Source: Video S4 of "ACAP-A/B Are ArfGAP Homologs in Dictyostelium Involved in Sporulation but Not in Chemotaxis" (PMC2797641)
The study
ArfGAPs switch off Arf GTP-binding proteins, which regulate membrane traffic and actin. The authors disrupt both ACAP genes in the social amoeba Dictyostelium discoideum and compare the mutants with the wild-type parent, AX2, in growth, development, spore formation, actin organisation and movement.

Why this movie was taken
It is part of a micropipette assay. Double-mutant cells (acap-A null; acap-B cut down to residues 1-290, without its catalytic part) were starved and given cAMP pulses for 5-6 h, then plated on a glass-bottomed chamber. A glass needle filled with 1 µM cAMP, entering from the right, acts as a point source. Single panel, greyscale transmitted light, no fluorescent marker. Videos S2-S4 show mutant clones; which clone is here is not stated. The caption says one frame every 20 s, played at 15 frames/s (300x real time); the methods say every 10 s. No clock or scale bar is visible.

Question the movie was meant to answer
How do cells lacking both ACAPs behave, singly and as a group, when exposed to a point source of cAMP?

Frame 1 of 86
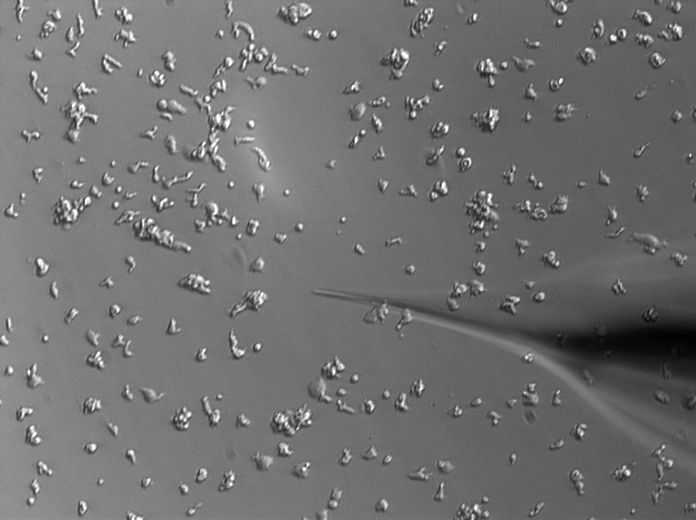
These starved Dictyostelium amoebae are in early development, when solitary feeders become cells that aggregate. In wild-type cells, starvation and cAMP pulses induce the receptor cAR1, the adenylyl cyclase ACA and adhesion proteins. cAR1 and its G protein read the cAMP gradient, driving actin polymerisation at the front while myosin II contracts the rear. ACA makes and releases more cAMP, so cells relay the signal and follow one another head to tail in streams. ArfGAPs could affect this through membrane traffic or cortical actin. The needle therefore tests whether cells lacking both ACAPs can still polarise, climb the gradient and recruit neighbours.

For now the population is dispersed and shows no common orientation toward the needle tip, around which few cells lie. Many cells are rounded or irregular, but others are already elongated, and some lie in short chains, mostly on the far side of the tip from the needle shaft. This suggests that at least part of the population is developmentally competent. Compact clumps probably reflect adhesion acquired during pulsing in suspension. A few cells are unusually broad and flat; they may be enlarged or simply spread. A single frame cannot show whether any cell is responding yet.

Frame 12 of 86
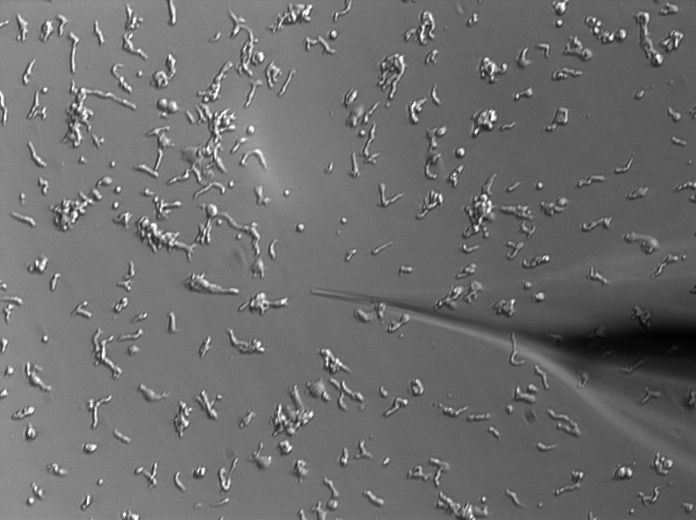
The mutant cells are polarising: over 11 frames (about 2-4 min, depending on the true frame interval) many rounded or irregular amoebae become slender rods, so losing both ACAPs does not prevent elongation. Actin is probably assembling at one end while myosin II restrains the sides and rear.

The clearest directional response lies opposite the needle shaft, where two clumps near the tip push elongated cells out toward it. A clump farther away extends a thin arm, apparently of cells in a row, roughly tipward. Cell-cell adhesion may hold these leaders to the group.

Elsewhere, elongation outpaces orientation. Cells far from the tip and beside the shaft lengthen too, but point many ways and have barely converged. Diffusing needle cAMP, relay by neighbours, or recovery after plating could each explain this. A minority stay round and nearly stationary, including some close to the tip, so responsiveness is probably uneven.

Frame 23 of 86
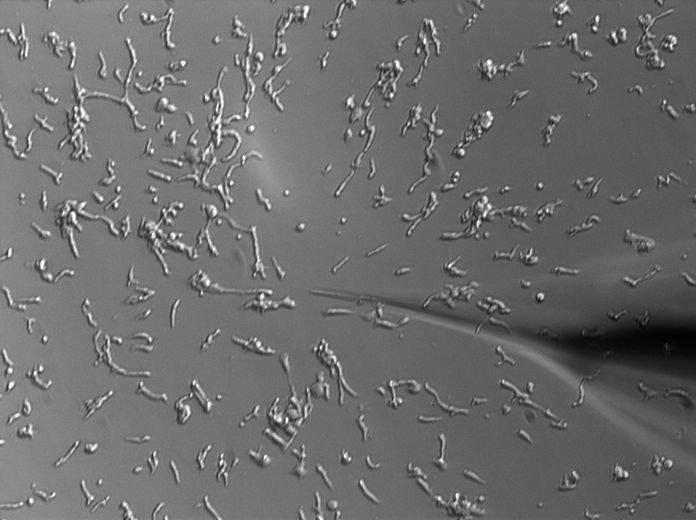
The mutant cells now respond to the source as connected groups: clumps unravel into chains, and the tipward bias, earlier clearest opposite the shaft, appears on other sides too. On the needle-tip side of two groups above the tip, slender files lengthen toward it, while a clump below sends out a long, thin cell the same way. Nearest the tip, one clump's arm stretches until it reaches the neighbouring group, although its bulky rear hardly moves. Leading cells are probably pulling forward against adhesion to those behind, so the arm grows faster than the group travels.

The chains could form by head-to-tail following, with cells relaying cAMP released by those ahead, but adhesion alone could also draw a clump out into a file. Farther away, branches point in several directions and some join, suggesting local cues compete with the needle. Several round cells still have not moved, and few cells have accumulated at the tip. Losing both ACAPs therefore does not prevent directed extension or chain formation; without wild type here, efficiency cannot be judged.

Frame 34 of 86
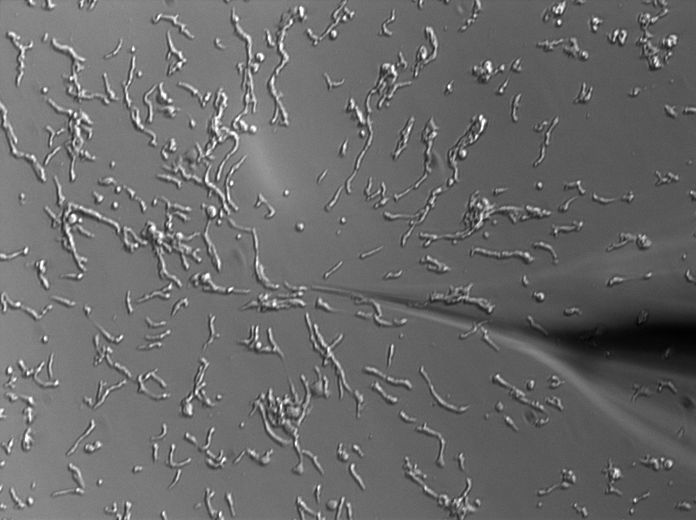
The mutant cells are now streaming toward the source: files on several sides lengthen and align with the needle tip, and the first cells gather there. Opposite the shaft, the small group creeps forward and a single cell ahead of it comes to within a cell length of the tip, while a chain from above brings its front down alongside the group without yet joining it. The long arm that had reached this group sends its front cells in, then the strand behind them thins and parts, so that contact did not hold as a stream. Above the tip, a compact clump unravels into a long file that runs parallel to its neighbours, so a shared gradient is probably steering them. Below, another clump strings out tipward, while a cell in front of a bulky group stays tethered by a very thin strand, consistent with traction at the front against adhesion behind.

Farther out, connections are being remodelled. One bridge between two chains parts, and the freed file advances roughly tipward; elsewhere an arm meets the next clump, favouring local recruitment. cAMP relay could explain this, but so could contact and adhesion.

Several round cells near the tip still have not moved, and distant clumps behind the shaft remain compact, so responsiveness stays uneven.

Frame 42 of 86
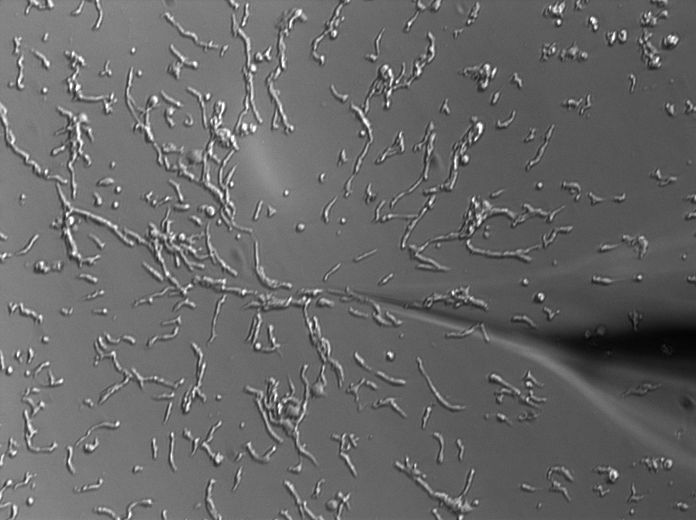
The mutant cells are now joining separate streams into a branching network that drains toward the needle. Over eight frames (about 1.5-3 min), chains opposite the shaft link end to end, so a nearly continuous file runs from far out in the field to the tip, with side branches feeding in. A file below the tip also advances until its front reaches the group there.

Neighbours compete with the needle as guides. Beside the shaft, a chain gains cells at its rear, then its front bends away from the tip toward an adjacent clump. This turn, made before contact, favours a diffusible cue, probably relayed cAMP, over adhesion alone, though random turning or a fine unseen protrusion remains possible.

Links also fail: above the tip, a leading cell separates from its file, and the thin tether below is no longer visible, perhaps because traction exceeded adhesion. Several round cells and the distant clumps behind the shaft still have barely moved.

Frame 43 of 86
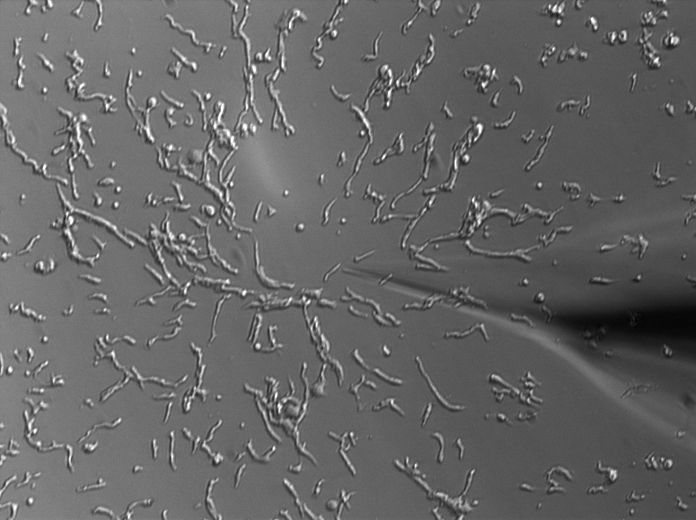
The mutant cells now face a relocated cAMP source: the needle tip has shifted one or two cell lengths away from the group gathered around it, while that group and its incoming streams have stayed put. A small molecule like cAMP diffuses over such distances in seconds, so the gathered cells should soon sense a new uphill direction, whereas distant streams should see little change in angle. The nearest cells have not visibly turned, and the group keeps its old axis, so their polarity still reflects the earlier source. In wild-type cells, strongly polarised amoebae often steer the existing front rather than build a new one; whether these mutants do so is now testable.

Farther out, local recruitment continues independently of the move: near the field edge, a chain extends and meets its neighbour. Above the needle, one file loses contact with an adjoining chain as a nearby cell joins that chain, consistent with adhesive links being exchanged. Several round cells near the tip remain unresponsive.

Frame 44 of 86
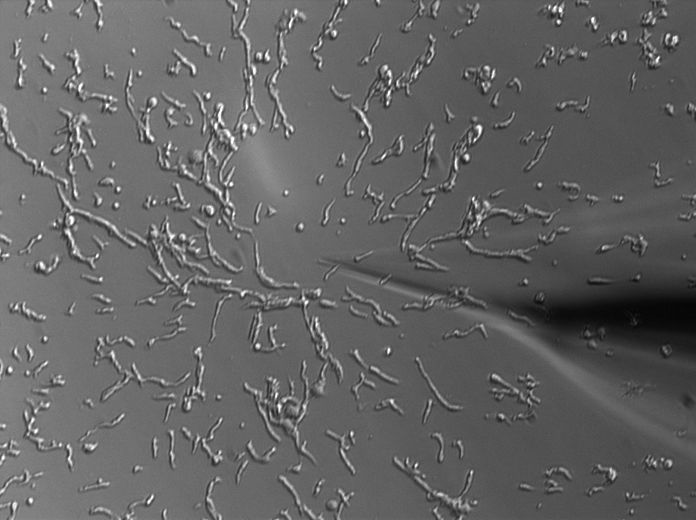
The mutant cells have the source moved on them a second time, and one frame (10-20 s) later their streams have not visibly reoriented. The needle tip now opens onto nearly bare ground beside the gathered group, and it has passed a lone elongated cell that previously lay just beyond it. That cell should soon sense a steeply changed gradient, yet it keeps its axis. In other Dictyostelium work, receptor and Ras signalling respond to new cAMP within seconds, but visible turning takes longer, so this lag does not indicate a defect.

Existing motility continues: the file entering the gathered group from above pushes its front slightly farther in. Its rear, joined until now to the chain behind, is being drawn out into a thin link, as expected if traction at the front outpaces the followers. Far from the needle, a rounded cell in a pair elongates, so some inactive-looking cells can still polarise. Apparent changes in cells under the shaft mostly reflect its shifted shadow.

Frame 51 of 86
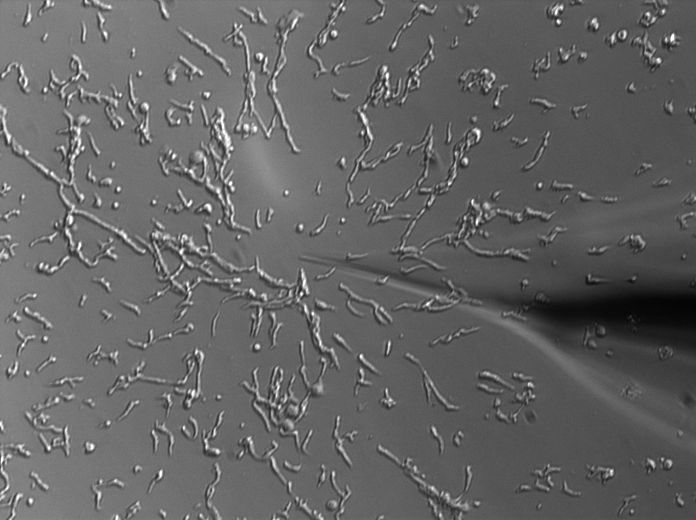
The mutant cells gathered near the needle now reorient toward the relocated source. Just after the previous view the tip shifts by about another cell length, to lie beside the group's leading end. Within a few frames a cell at the head of the file from below rises through the group toward it, and by now, about 1-2.5 min after the previous view, a peak of cells points directly at the tip. Cells that had led along the old axis shorten or round up, and most draw back. cAMP sensing in cells lacking both ACAPs can therefore redirect motility. The first riser seems to be a front already heading tipward, so steering existing fronts may be enough, but in a packed group I cannot exclude new ones.

Streams keep exchanging followers. The file entering the group from above finally breaks from the chain behind as their long-standing link thins away, while a neighbouring file advances to its rear and takes that place. Relayed cAMP or contact could recruit it.

Farther out, the paired files above move inward, and one brings its rear along, so whole streams travel rather than merely stretch. Below the shaft, a hooked cell or short chain straightens and advances tipward. Several round cells near the tip and distant clumps still barely move.

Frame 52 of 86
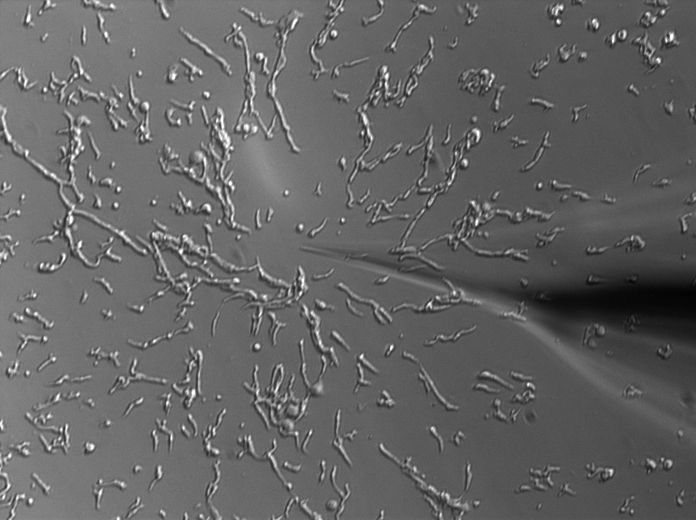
The gathered mutant cells keep the polarity they had just established. The needle tip has been nudged roughly another half cell length away, yet the group's peak still points at it and has neither visibly advanced nor turned. At 10-20 s, this mainly limits how fast the response can be. Because the new source lies almost straight ahead, the existing fronts need little steering, so this small move tests reorientation only weakly.

The file from below, whose head had fed the peak, is now losing contact with the group's base: a narrow gap opens, probably because the cells that rose into the peak pulled away from those behind. Below the shaft, a short chain shifts slightly tipward, front and rear together, so it travels rather than just stretches. Farther out, below the far side of the gathered group, a file that reached an upright chain now stops roughly half a cell length short of it. The link has probably parted under tension, though bending or turning cells could also open the gap. Clearer outlines beneath the shaft mostly reflect its shifted shadow, not new spreading.

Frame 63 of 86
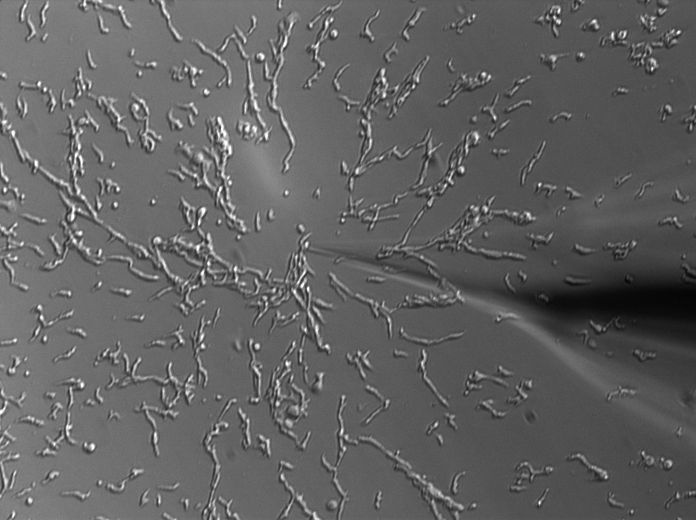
The mutant cells reach the relocated source, so reorientation has become net travel up the gradient. The group's peak first draws back slightly over two or three frames, then lengthens steadily over about six into a narrow column at the needle tip, so the new front was retracted once before it held. One elongated cell comes in from the far side of the tip to meet it, and the lone cell that the needle had passed joins the column's flank from the shaft side; convergence from different directions fits a shared cAMP gradient. The file below the group closes its gap and joins the column base, probably recruited by relayed cAMP or contact.

Recruitment continues farther out. Opposite the shaft, a side branch advances steadily alongside the main stream. A small clump above that stream stretches into it, and its rounded cell becomes teardrop-shaped. Beside the shaft, one file's front meets another's rear.

Some compact clumps behind the tip now elongate, so part of the earlier inactivity was delay. Yet a round cell stays put even as cells at the column's front touch it, so proximity to cAMP is not what it lacks; it may be unpolarised or unhealthy.

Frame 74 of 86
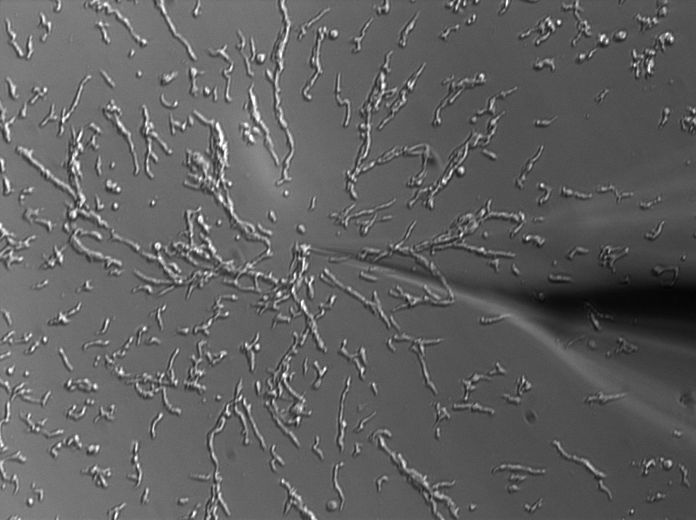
The mutant cells hold at the source while their streams keep travelling in and breaking up behind it. The gathered column no longer climbs: its front draws back from the inert round cell and broadens at the needle tip, as expected where a gradient peaks and gives no further uphill direction. Above the group, a file advances past its old endpoint and bends round to meet the gathered cells, while files beside and below the shaft also move tipward.

Opposite the shaft, the main stream's rear comes inward, so it travels as a whole. Its side branch first merges into the stream, then parts behind the leading cells, leaving a hooked remainder. Lower down, another file briefly links to the stream before breaking into short pieces. Probably front cells pull away faster than adhesion can hold followers, though fading relay could also loosen files.

Behind the tip, separate cells assemble into a new chain, so recruitment continues. Whether this fragmentation exceeds wild type cannot be judged here.

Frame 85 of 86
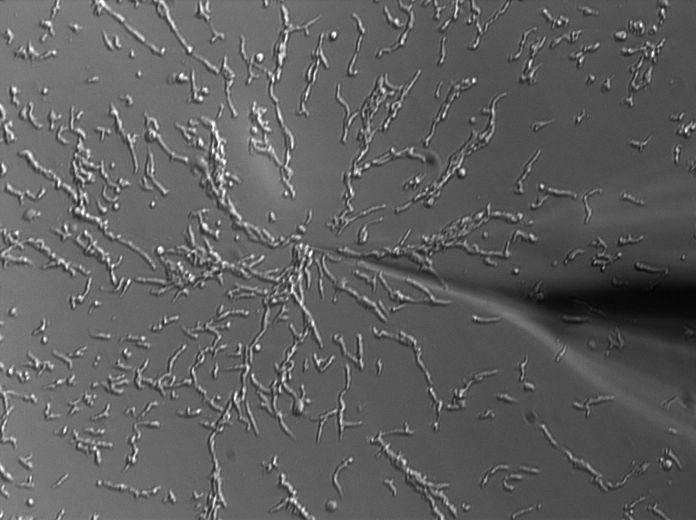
The mutant cells now converge on the stationary needle from nearly all sides, so chemotaxis and streaming both still operate without functional ACAPs. The group stays at the tip and thickens by recruitment: the file from above bends in and reaches its front, and a stream along the shaft closes the gap from the opposite side. Below, scattered cells assemble ahead of a distant file, linking it to the column's base, as expected if cells relay cAMP outward, though needle cAMP and contact could contribute.

Breaks prove repairable. Opposite the shaft, the main stream soon parts and a short segment lingers, nearly stationary, until cells from behind rejoin it. Stalled cells in the middle of a stream, and not only slow followers, can therefore open gaps. The hooked remainder straightens and advances. Farther in along that stream, cells crowd into a compact clump, perhaps a local cAMP source.

The round cell at the tip still does not polarise, even with streams touching it.

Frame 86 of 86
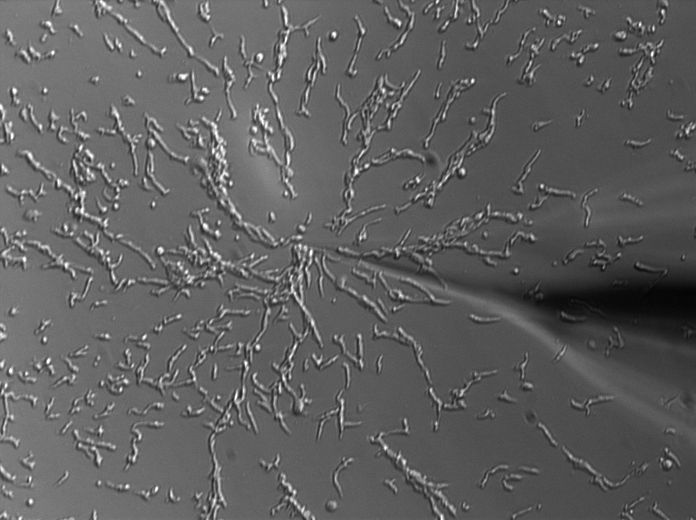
The mutant cells keep feeding into their streams at the last step, 10-20 s later, while the group at the needle holds its place. Opposite the shaft, one or two short cells waiting between two files swing into line and appear to bridge them, linking outer followers to the clumped stream that leads to the main group. Below the shaft, a branch seems to close its last gap with a neighbouring file, and behind the tip separate cells nearly join into an arc. Relayed cAMP probably draws them together and adhesion may hold them, but links this fresh may not last.

Single cells far from the tip still change shape and direction, while the round cell beside it stays inert. The movie shows that cells lacking functional ACAPs can polarise, chemotax and stream. Without wild type alongside, it cannot show how efficiently: subtler defects in speed, persistence or stream stability remain possible.

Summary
Starved Dictyostelium cells read cAMP through surface receptors; actin drives the front while myosin II contracts the rear. In wild type, cells relay cAMP and follow one another head to tail (PMC5445419). Times are ranges because the frame interval is 10 or 20 s; the caption's 20 s agrees with its own 300x playback, so the longer values are more likely.

Cells lacking ACAP-A and functional ACAP-B begin dispersed, with many rounded or clumped. By frame 12 (about 2-4 min), many have elongated. By frame 34 (5.5-11 min), clumps have unravelled into files directed at the needle, and the first cells gather there. By frame 44 (7-14 min), files have joined into a branching network and the needle has been moved twice; it shifts again by frame 46 and slightly at frame 52. The gathered group raises a peak toward the new source by frame 51 (8-17 min), draws it back briefly, then reaches the tip as a column by about frame 60 (10-20 min). By frame 86 (14-28 min), streams converge from nearly all sides, after repeated breaks and rejoining. Relay probably recruits distant cells and adhesion probably holds files together, but neither was measured.

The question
Singly, most double-mutant cells polarise and move, and many near the source orient toward it; a minority stay round. As a group, they form head-to-tail files, join them into streams and gather at the needle. Frames 12-34 show polarisation and directed streaming, frames 44-63 show the group following the relocated source, and frames 74-86 show continued recruitment.

The movie answers the descriptive question clearly: neither ACAP's catalytic function is essential for chemotaxis or streaming. The study's wild-type movie (Video S1) and two other mutant movies (S2, S3) show the same sequence of elongation, files and gathering at the needle. By frame 86, cells cover about 0.84 of the ground close to the tip in wild type, about 0.65-0.8 in the mutants, and least here, where the source was moved several times. With one field per movie and different starting densities, that difference says nothing about ACAPs. Changes in speed, persistence, sensitivity or stream stability could still be missed, and the remaining ACAP-B fragment might retain non-catalytic functions.

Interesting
1. A round cell stays inert at the needle even when streams touch it, whereas some compact clumps elongate late. Small round bodies also sit still among moving streams in the wild-type movie, so this need not come from losing the ACAPs. It may be dead, undeveloped or unable to polarise. I am sure of the behaviour, not the cause. A viability dye, a cAR1 reporter and a Ras-activation reporter would separate these.

2. Streams part and later rejoin, notably opposite the shaft (frames 74-85). Stalled middle cells, weak adhesion or fading relay could cause this. Wild-type files also part and rejoin in Video S1, for example beside its needle shaft (frames 76-84), so breaks alone are not a mutant trait; only their frequency could be. Compare break rates in wild-type, mutant and rescued cells, while imaging adhesion proteins and a cAMP sensor.

3. Several cells in frame 1 are unusually broad and flat, and a large rounded body lies within the group below the tip from about frame 12 to the end. No equally broad, flat cell was obvious in the part of the first wild-type frame viewed close up. Failed cytokinesis could produce large multinucleate cells, but spreading, cell clustering or variation between fields could look similar. I have low confidence. Nuclear staining and volume measurements in both strains would test this.

